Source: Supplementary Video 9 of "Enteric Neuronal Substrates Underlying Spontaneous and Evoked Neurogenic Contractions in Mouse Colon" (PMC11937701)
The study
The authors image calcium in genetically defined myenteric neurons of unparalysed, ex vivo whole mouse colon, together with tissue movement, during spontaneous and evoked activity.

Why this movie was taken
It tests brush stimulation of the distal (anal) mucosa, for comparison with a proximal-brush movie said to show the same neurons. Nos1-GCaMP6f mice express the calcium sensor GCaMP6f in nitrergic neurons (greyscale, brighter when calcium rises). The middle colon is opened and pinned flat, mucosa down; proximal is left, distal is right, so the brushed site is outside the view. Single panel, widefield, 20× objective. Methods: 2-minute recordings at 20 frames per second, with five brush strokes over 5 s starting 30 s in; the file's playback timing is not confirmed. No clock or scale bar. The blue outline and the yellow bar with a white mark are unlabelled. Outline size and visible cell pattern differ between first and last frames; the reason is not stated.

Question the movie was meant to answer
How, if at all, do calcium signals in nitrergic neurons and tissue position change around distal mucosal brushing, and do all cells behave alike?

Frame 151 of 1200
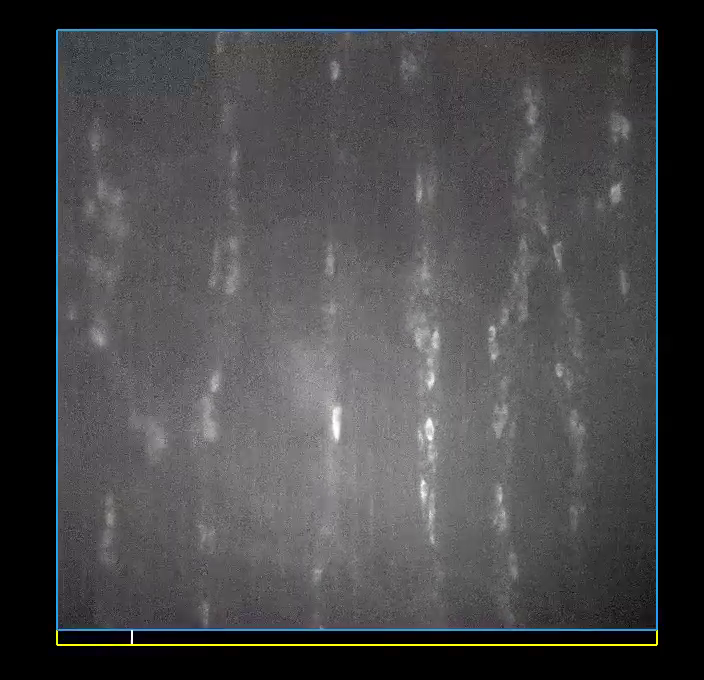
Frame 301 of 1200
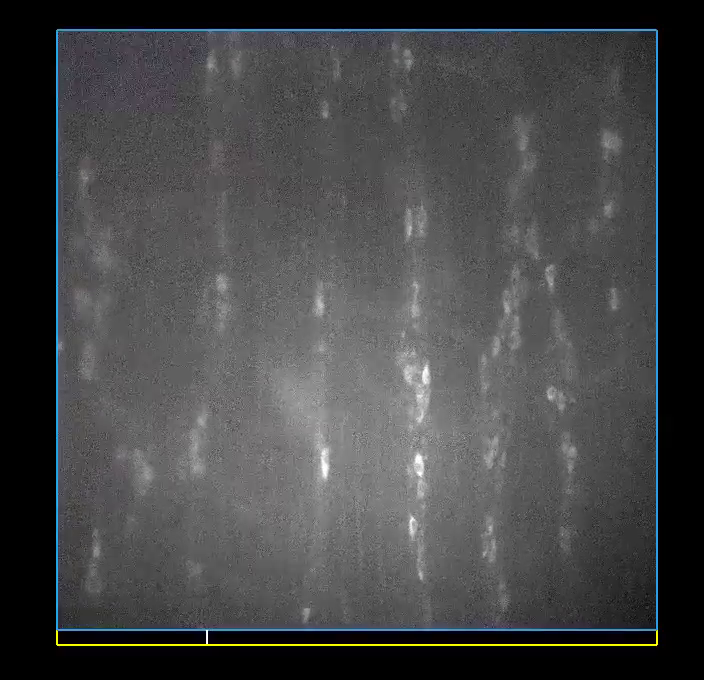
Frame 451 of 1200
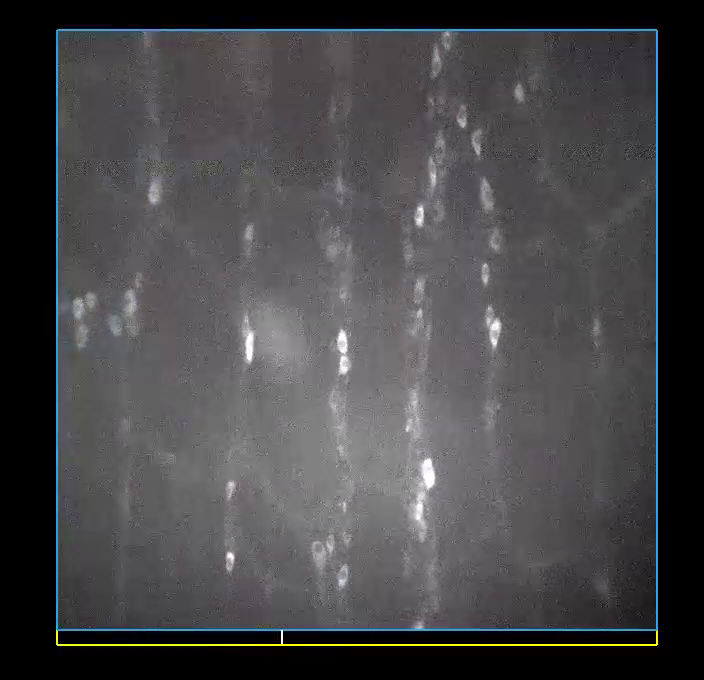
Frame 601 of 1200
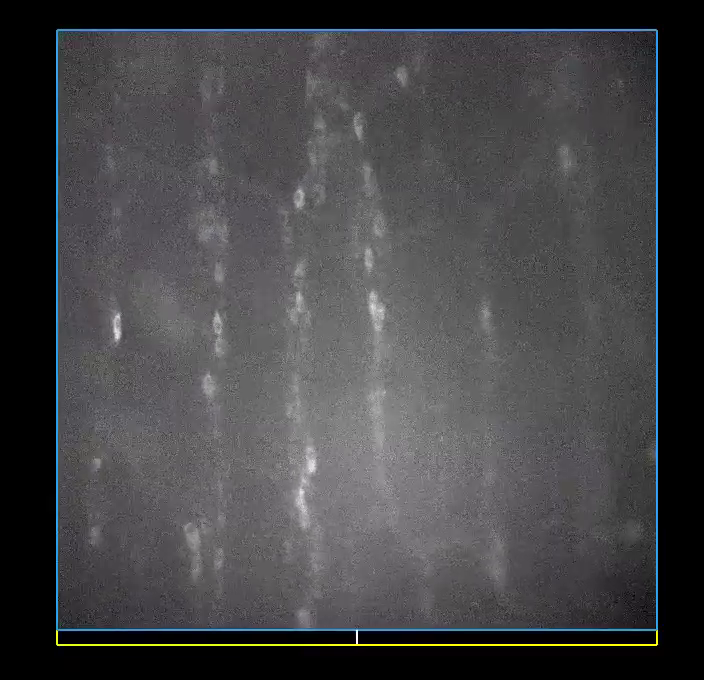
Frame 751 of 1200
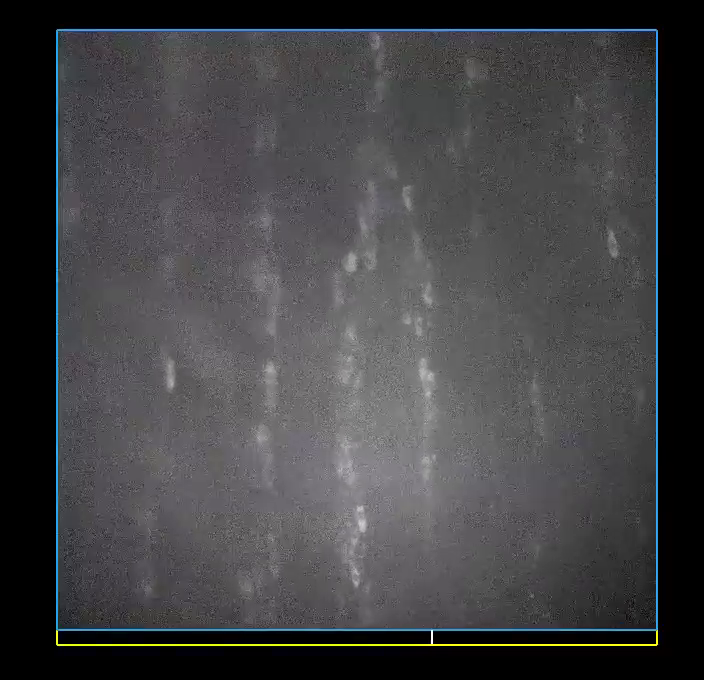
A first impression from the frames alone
Selective loss of calcium comes just before the wall moves, followed by flares in a different subset. Seen (notes and frames 343-411): many somata dim before the large oral displacement, then a minority become very bright. Established: nitrergic motor neurons mainly relax muscle, and the nitrergic population also includes descending interneurons. Inference: tonic inhibitory output may be withdrawn to permit contraction while another nitrergic subset is recruited synaptically or by stretch. Dimming before movement would be informative because displacement could not cause it. Focus softens around the same time, so the split is more secure than the exact lead.

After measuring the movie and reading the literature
Inhibitory gut neurons dim before contraction
As a brushed mouse colon starts to contract, about a third of the nitric-oxide neurons that could be followed (33 of 94) go dim and about a quarter (24 of 94) light up; the dimming starts just before the main oral movement but during smaller wall movement, and the authors already report this pattern.

Nitrergic neurons are thought to hold colon muscle relaxed between contractions. The first reader proposed that many lose calcium before the wall moves and that a different minority then flares.

What could not be tested comes first. There is no red reference, no paralysed tissue, no nitric-oxide blockade and one distal-brush nitrergic trial. And one measurement goes against the wording: the dimming does not precede all movement. A small distal drift begins near frame 320 and a transverse shift near 341; the large oral displacement starts near 355-359. Cells that will go dark and cells that will flare are indistinguishable up to 345 (p = 0.16 or more) and separate only at 346-354. 'Displacement could not cause it' therefore fails.

The split itself is seen. Of 94 cells followed into the contraction, 33 ended below 60% of baseline and 24 above 150%. At 346-354, before the large oral displacement, 24 of 33 later-off cells but 8 of 24 later-on cells had fallen below 75% (medians 0.54 and 0.83, p = 0.0027, separate baselines). Flares had a median onset at 379.

Focus does soften, and cells widen from 8.3 to 10.2 pixels. Blurring the baseline image to the width seen at 346-354 predicts a fall to about 0.86 in either group, and 0.97 in a wide aperture. Off cells fell to 0.54 and 0.66. Uniform blur thus explains about the on-cell loss, not the off-cell loss; unequal depth changes remain possible. I did not detect a loss of the 1 Hz flicker, and single-cell onset times failed a placebo test, 44 of 119.

In other movies the result is mixed. The spontaneous nitrergic movie agrees, with 67 of 115 cells below 75% at unchanged width, during distal drift. The proximal-brush movie is weak, 34 of 113 with a median of 0.92. The cholinergic movie shows 15 of 139. The method sees a brush response where one exists: 1.50 in the proximal movie, 0.94 here.

Cell function, withdrawal of inhibition, and synaptic or stretch recruitment are inference. The paper reports that nitric-oxide blockade does not stop the complexes.

The finding is the paper's own. Its abstract states that nitrergic neurons shut off just before contraction onset and others start just after; Figure 8B plots it; Figure 10D labels off and long-on cells after distal-brush contractions. Hennig and colleagues described reduced and recruited nitrergic groups in 2015. What remains is one unplotted distal-brush example, so I score it low.

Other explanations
Focus blur alone (about 7%): for, width rises in the same frames and the on-cell core loss (0.83) is near the blur prediction (0.86); against, off-cell core 0.54 and disc 0.66 against predicted 0.86 and 0.97, no x or y gradient. The simulation is uniform in-plane Gaussian blur; depth shifts unequal from cell to cell are not excluded.
Response to early distal/transverse movement or stretch (not excluded; compatible with the off subtype): small movement precedes the separation in main and accompanies dimming in mmc6. The reader's 'displacement could not cause it' fails.
Direct effect of the distal brush (about 8%): dimming falls near the end of the inferred brush; against, mmc6 dims with no brush.
General preparation artefact (about 5%): mmc5 cholinergic cells 15 of 139 core and 6 of 139 disc below 0.75 at 401-415, as distal movement begins; different mouse line and field, so a contrast and not a strict control.
Bleaching or display gain: unlikely, cells in one frame move oppositely.

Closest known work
PMC11937701 (source, opened): same preparation, cells, off/on split and lead; what is left is one unplotted distal-brush example.
PMC4639702 (Hennig 2015, opened): nearest earlier paper. In nNOS-GCaMP3 colon some nitrergic neurons reduced Ca2+ transients during a spontaneous complex (read as inhibitory motor neurons) and others began sustained trains at its onset (read as interneurons), citing Bayguinov 2010, which I could not open. Differs: spontaneous, and no lead before movement in the passage read.
PMC3796268 and PMC6416298 (not opened, abstract openings only): nitric oxide in complexes and tonic inhibition.

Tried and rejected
Per-cell dimming onset: placebo hit 44 of 119. Flicker loss: not detected. Shared-baseline grouping (40 off, 23 on, p=0.0002): replaced by separate baselines, which weakened core p to 0.0027 but kept the sign. My earlier estimate that a third or more of the loss is blur: replaced by the blur simulation; it predicts about 0.86-0.87 for every group. mmc8 as a firm repeat: downgraded to weak. Positive control: mmc8 rose to 1.50 during the brush while main stayed at 0.94, so the pipeline sees a real brush response and its absence here. Widths compared only within a movie; mmc5 ganglia are crowded.

